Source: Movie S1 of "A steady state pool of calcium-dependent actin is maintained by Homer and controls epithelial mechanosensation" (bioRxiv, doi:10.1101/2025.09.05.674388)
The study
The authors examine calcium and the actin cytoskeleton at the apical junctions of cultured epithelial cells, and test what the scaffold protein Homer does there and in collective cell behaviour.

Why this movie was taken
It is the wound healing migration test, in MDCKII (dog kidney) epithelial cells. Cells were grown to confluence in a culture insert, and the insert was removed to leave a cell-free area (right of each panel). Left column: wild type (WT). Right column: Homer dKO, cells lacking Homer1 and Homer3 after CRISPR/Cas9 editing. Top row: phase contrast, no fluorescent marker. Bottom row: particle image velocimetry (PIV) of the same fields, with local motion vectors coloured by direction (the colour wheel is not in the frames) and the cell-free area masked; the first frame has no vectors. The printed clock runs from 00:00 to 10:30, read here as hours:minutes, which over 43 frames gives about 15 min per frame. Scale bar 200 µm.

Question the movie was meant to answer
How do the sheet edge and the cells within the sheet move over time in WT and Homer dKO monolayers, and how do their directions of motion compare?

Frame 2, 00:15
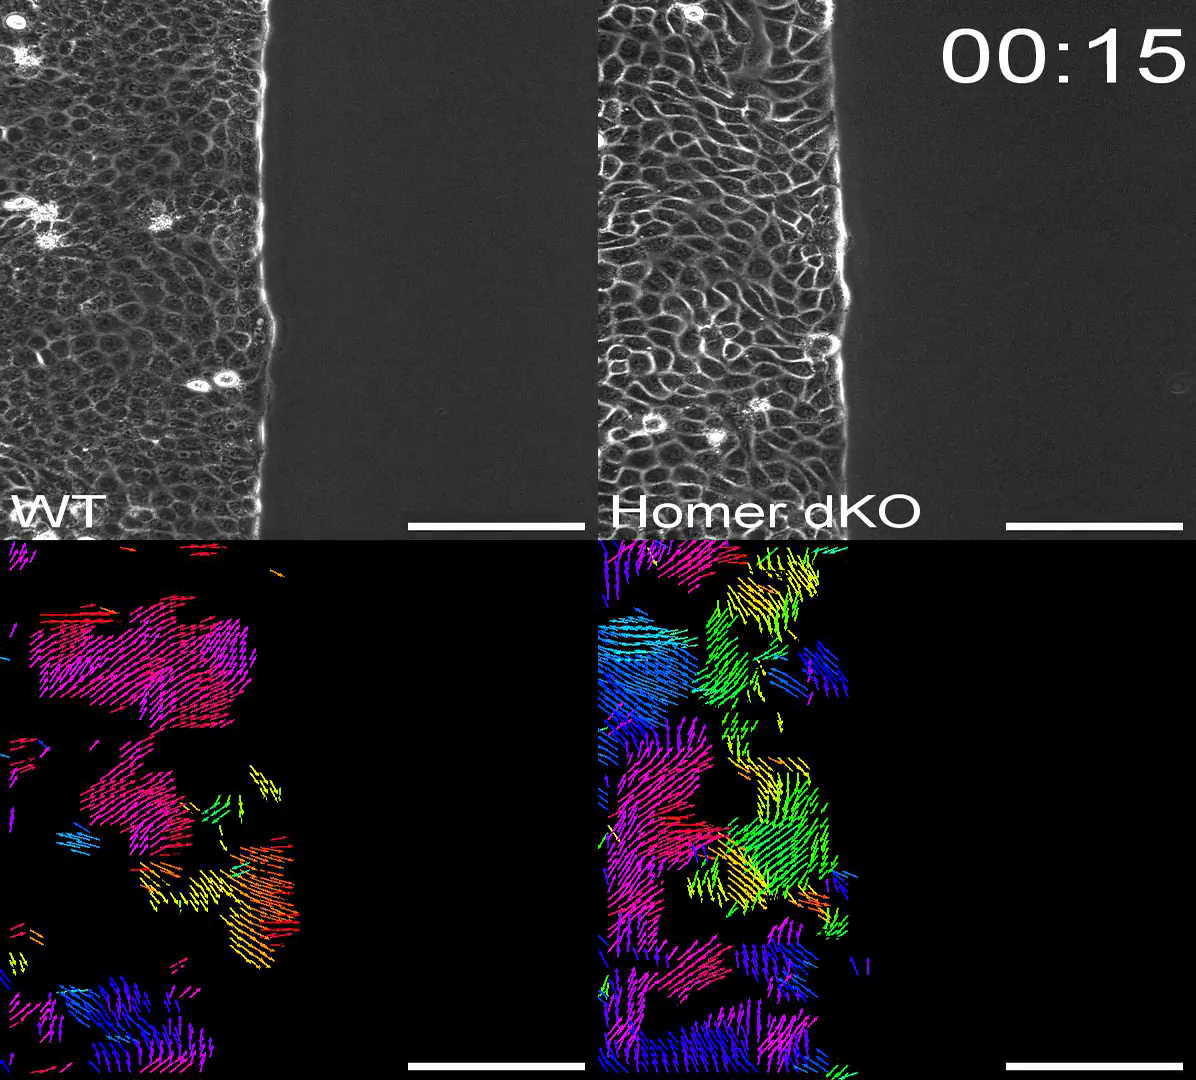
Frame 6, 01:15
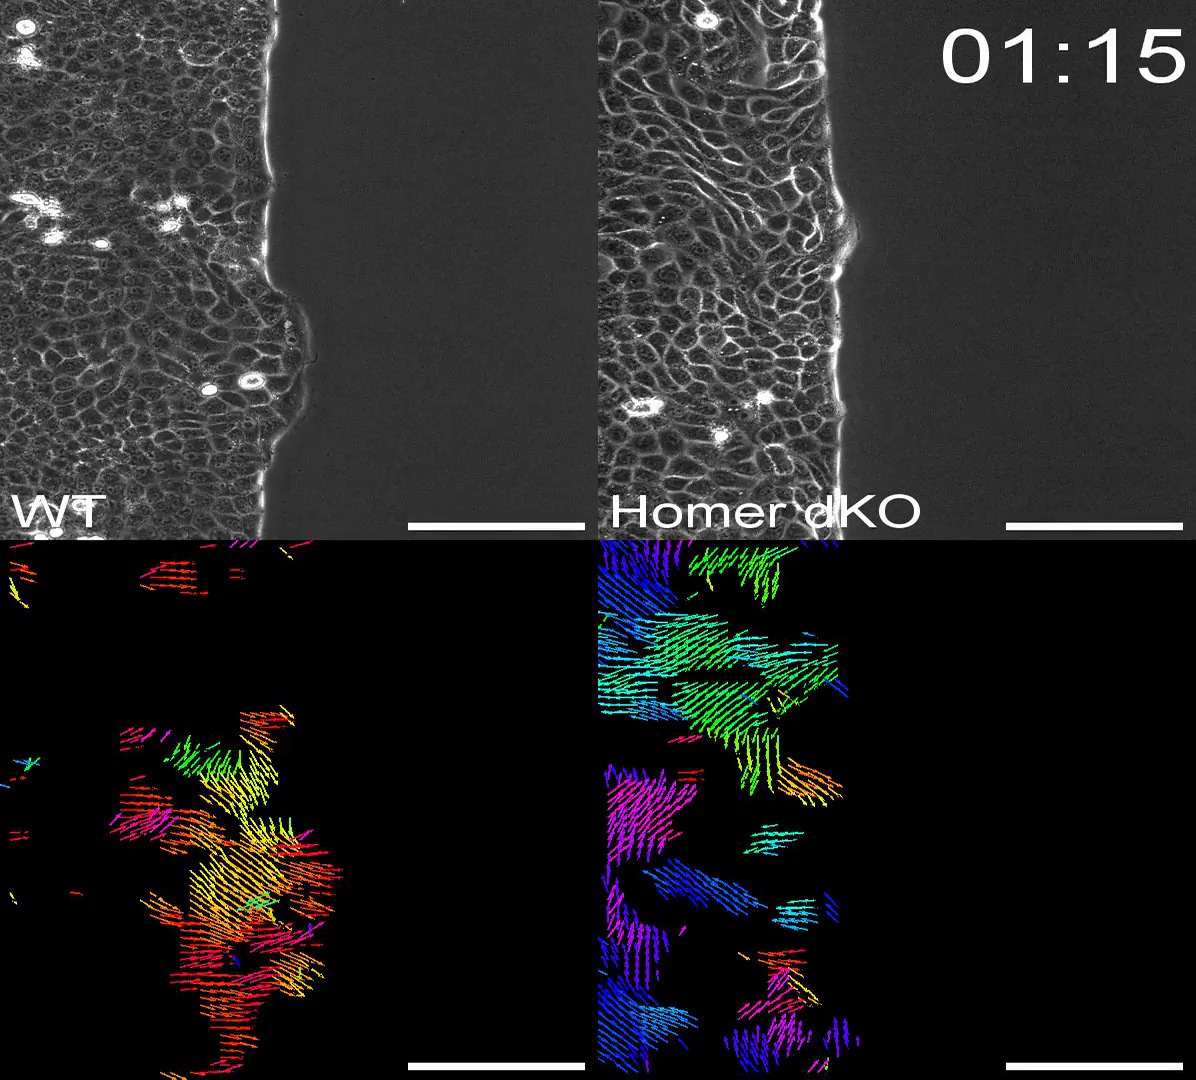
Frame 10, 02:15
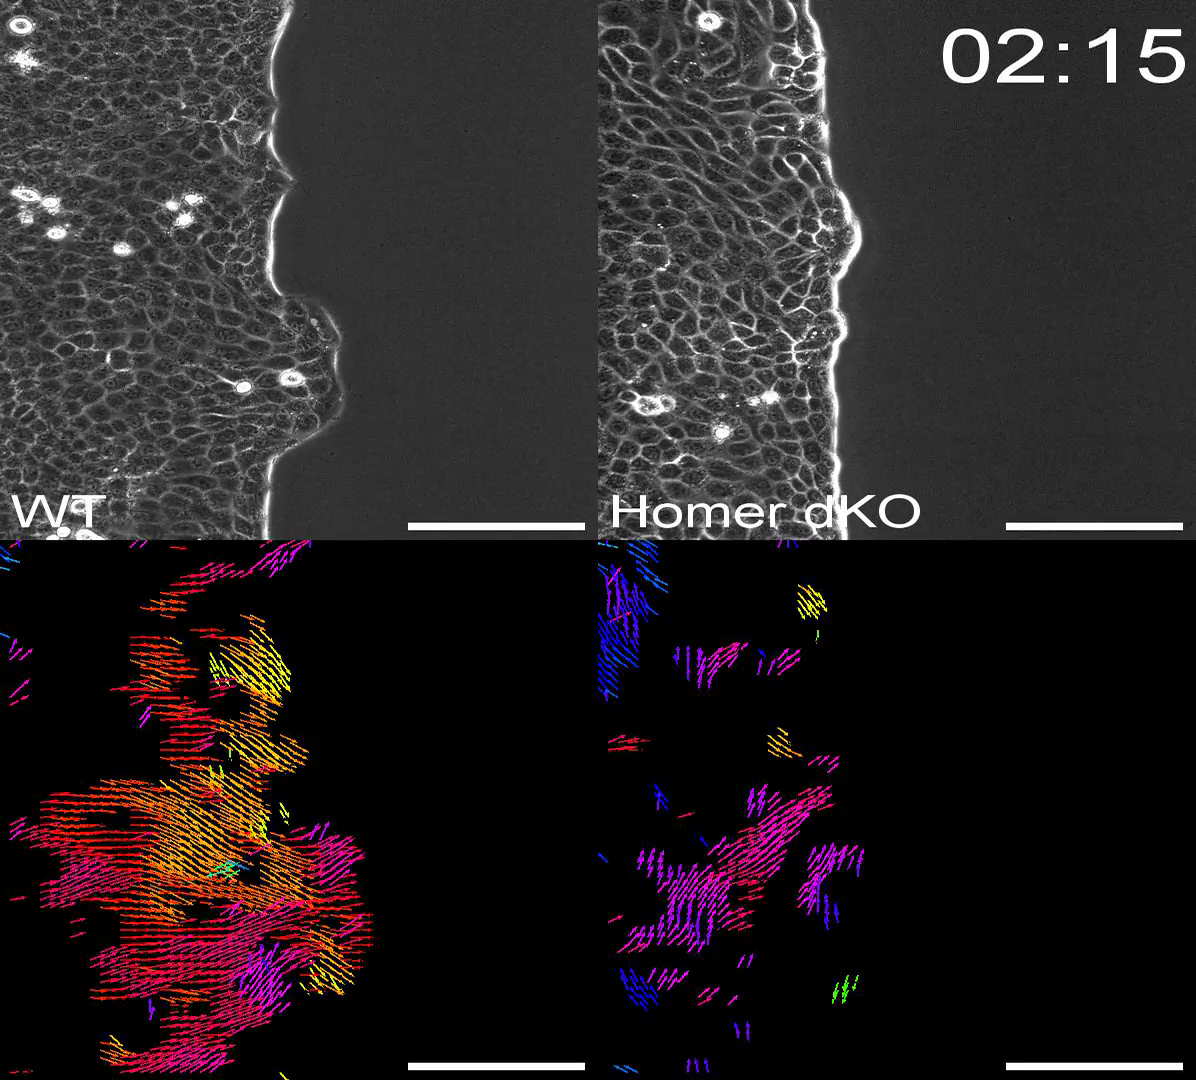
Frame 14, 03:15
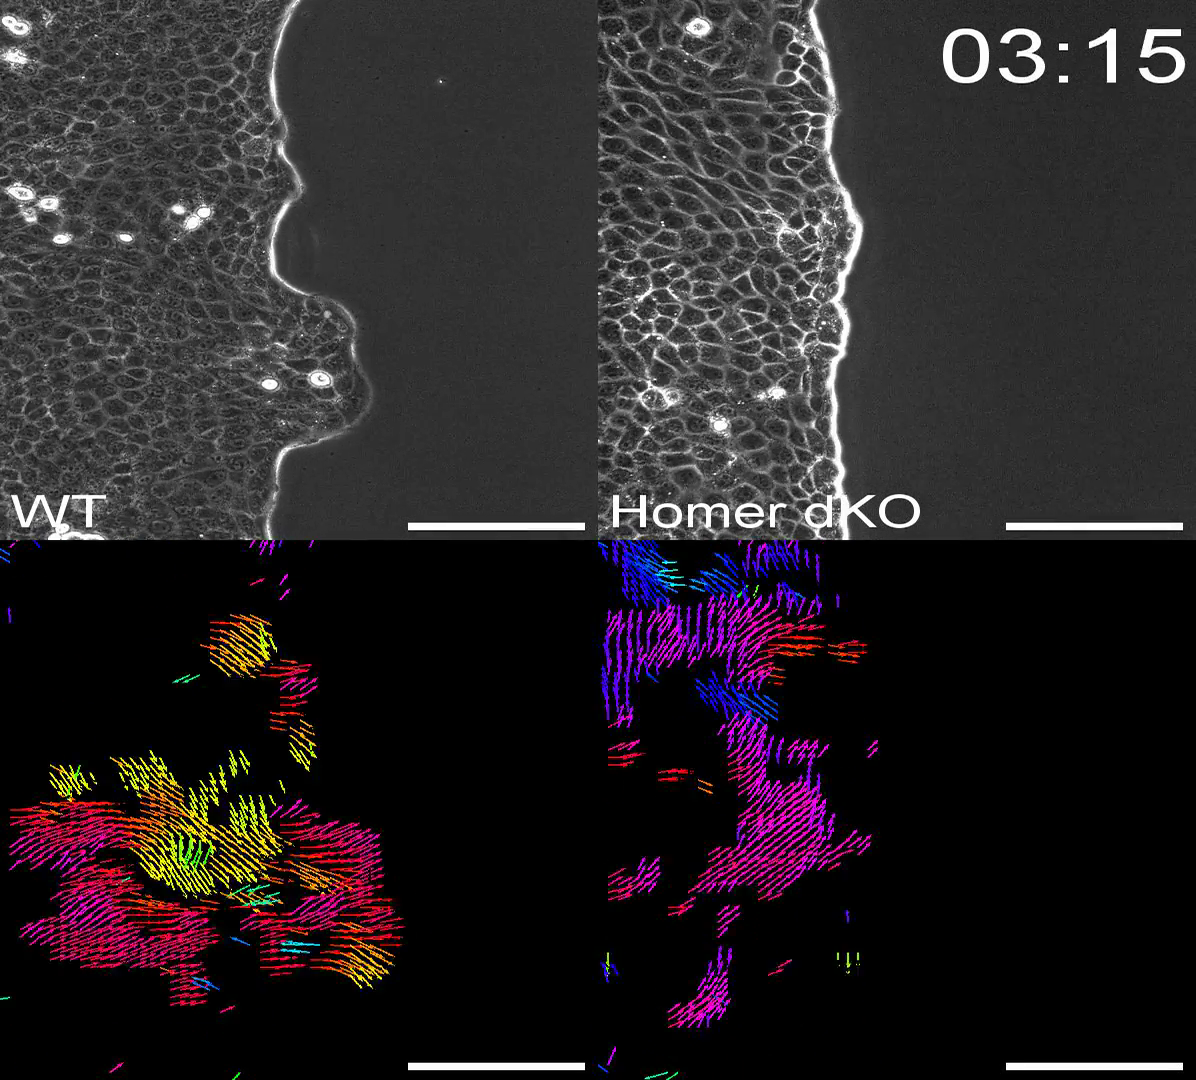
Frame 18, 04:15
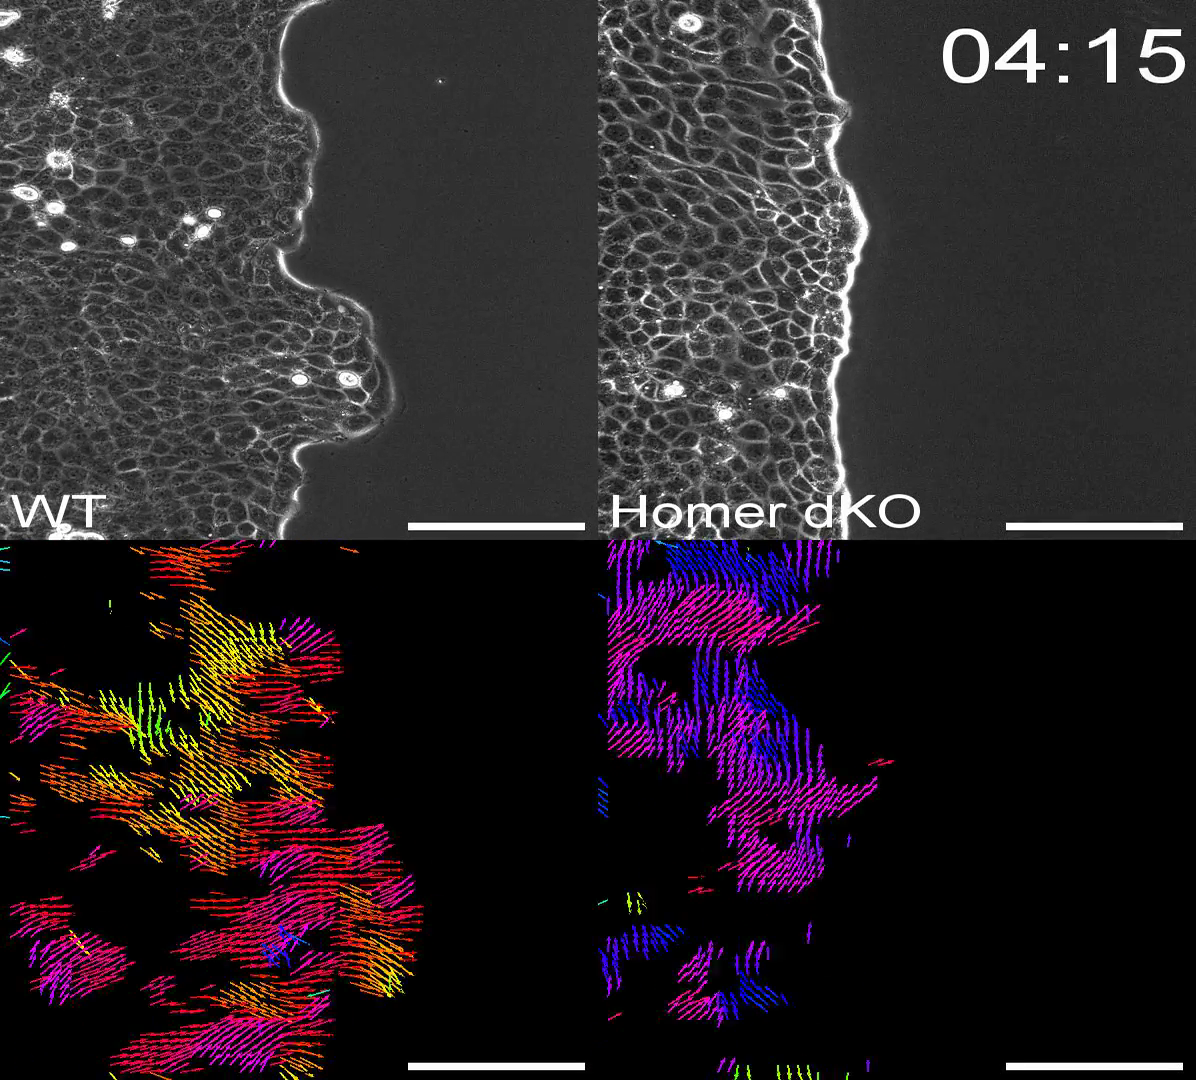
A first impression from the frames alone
DKO cells drift along the free edge in one sense for most of ten hours, like an edge flow. The frames show changing patches, but from about 02:15 the large dKO domains mostly travel along the border in the same sense, tilting outward or inward around that heading. Random swirling should lose its sense over hours. The sheet may therefore keep a stable collective polarity that is set tangentially, not toward the gap. From other work, epithelial and other cell sheets can show chiral or boundary-guided edge flows. Guess: without Homer, the free edge no longer redirects an underlying tangential or chiral bias. A large swirl extending beyond the field, or slow stage drift, remains possible. Drift alone fits poorly, because another dKO group moves the opposite way at 05:00-07:00.

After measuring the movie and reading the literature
Homer-less sheet slides sideways together, least at edge
In the one field filmed, a sheet of kidney cells lacking Homer hardly enters the gap but slides along it in one direction for about ten hours, more slowly beside the free edge than deep inside, so this is not a flow driven along the edge, and whether losing Homer causes it is untested.

One dKO field and one side of one gap were filmed, so nothing here shows what Homer does. Replicate fields, the opposite edge and a rescue could not be examined. A test I could run, for a vortex centre inside the field, did not support one: cores appear in 15 of 42 frames in both genotypes.

With that said, the first reader's observation holds. The dKO sheet hardly advances (mean edge 252 to 275 px, against 271 to 450 px in WT), yet its field-mean motion is upward along the edge in 42 of 42 frame pairs. Of 126 parcels, 106 were followed to the end and the other 20 until lost; all were net displaced up, against 27 of 126 in WT. Raw kymographs show cell borders climbing. Gap marks stay within 1 px vertically and an imposed drift was recovered, so this is not the stage.

The reading as an edge flow fits poorly. Cells within 40 px of the edge were slower upward than those deeper than 180 px in 41 of 42 pairs. The picture is not simple: in frames 15-28 the fastest zone lay about 110 px in, and the edge zone itself went up in 35 of 42 pairs. Early headings were mixed, and a low band moved the other way in frames 22-28. The best account is a collective bulk flow not headed for the gap and slowed at the edge, probably a flank of a larger swirl (about 60%; swirl inferred). Unedited MDCK sheets do this: tangential inside, falling to zero in the outer zone, with no preferred handedness (PMC7498264). What is new is only the case: a stalled Homer dKO edge.

The interesting consequence concerns the word disorder. The paper calls dKO motion "incongruous and volatile". In this field the authors' displayed arrows are as mutually aligned in dKO (0.75) as in WT (0.76), but their mean cosine to the gap is 0.14 against 0.74. My PIV without their arrow threshold gives weaker dKO alignment, 0.57 against 0.76, so slow cells are less ordered. The paper's formula lies in a reference I could not open, and its dKO values (0.35-0.51) match neither number, so this is a question, not a correction.

Fig. S4C displays the shared heading in two frame pairs without comment; Fig. S5B, also opened, is static. Reporting alignment and cosine separately in the three existing experiments, on both gap sides, would separate a lost cue from lost coordination.

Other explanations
Edge-guided or chiral edge flow (the first reader's guess), about 10%. For: upward sense in 42 of 42 pairs; the edge zone itself upward in 35 of 42; mid-movie peak near 110 px, not at the deepest point. Against: edge slower than deep in 41 of 42 and than middle in 36 of 42. Handedness needs both gap sides: not run.

Field-wide bias unrelated to Homer (medium flow, density gradient, insert geometry, culture boundary), about 20%. For: one field, no rescue, no replicate. Against: WT shows little net sideways motion (-0.27 px/frame), but WT is another field with strong outward flow, so this is weak.

Chance persistence of ordinary swirling, about 7%. For: about 5 effective time samples. Against: t about 4.9.

Stage drift, about 2%. Against: gap marks within 1 px vertically, recovered control, shear. Residual: the marks could be optical, though absent at the same panel position in WT, and weak early.

PIV or display artefact, about 1%. Against: raw kymographs show climbing cell borders; two PIV window sizes and a synthetic shear agree (errors up to 0.28 px).

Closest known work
Nearest: PMC7498264 (passages opened), eLife 2020. Freely expanding MDCK sheets form persistent vortices up to millimetres; 350 µm tangential displacement through the centre, falling to 0 in the outer zone; direction split 51.5% / 49.5% as printed, 68 tissues. Same: MDCK, tangential interior, slower edge zone, many hours. Differs: unedited cells, normally advancing edge, vortex far from the edge. Left as new: a sideways-coherent interior beside a stalled edge in a Homer dKO field, n = 1.

PMC11023523 (passages opened), Sci Adv 2024. Epithelial sheets gain long-range polar order; near a scratch the field turns toward the wound. Differs: there the wound sets the heading.

Listing only, leads: PMC9943890 (T84 colony rotation), PMC7075903 (swirl-like correlations), PMC9585451 and PMC10942803 (cell chirality). Nine searches found no sideways flow after Homer loss.

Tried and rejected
- Stage drift: rejected (with imposed-drift control).
- Edge current: disfavoured, edge slower than deep in 41 of 42 pairs, control a check.
- A vortex centre in the field: looked for, not supported; core counts equal WT, 15 of 42 each.
- "Speed rises steadily inward at all times": my earlier wording, withdrawn; fails in frames 15-28.
- Survivor bias in parcels: the 20 lost dKO parcels were also all net up.
- Bulge travelling with the flow: inconclusive; peak y 224, 229, 224, 220, 208, 197, 235.
- Physical speeds: not given, scale bars disagree.

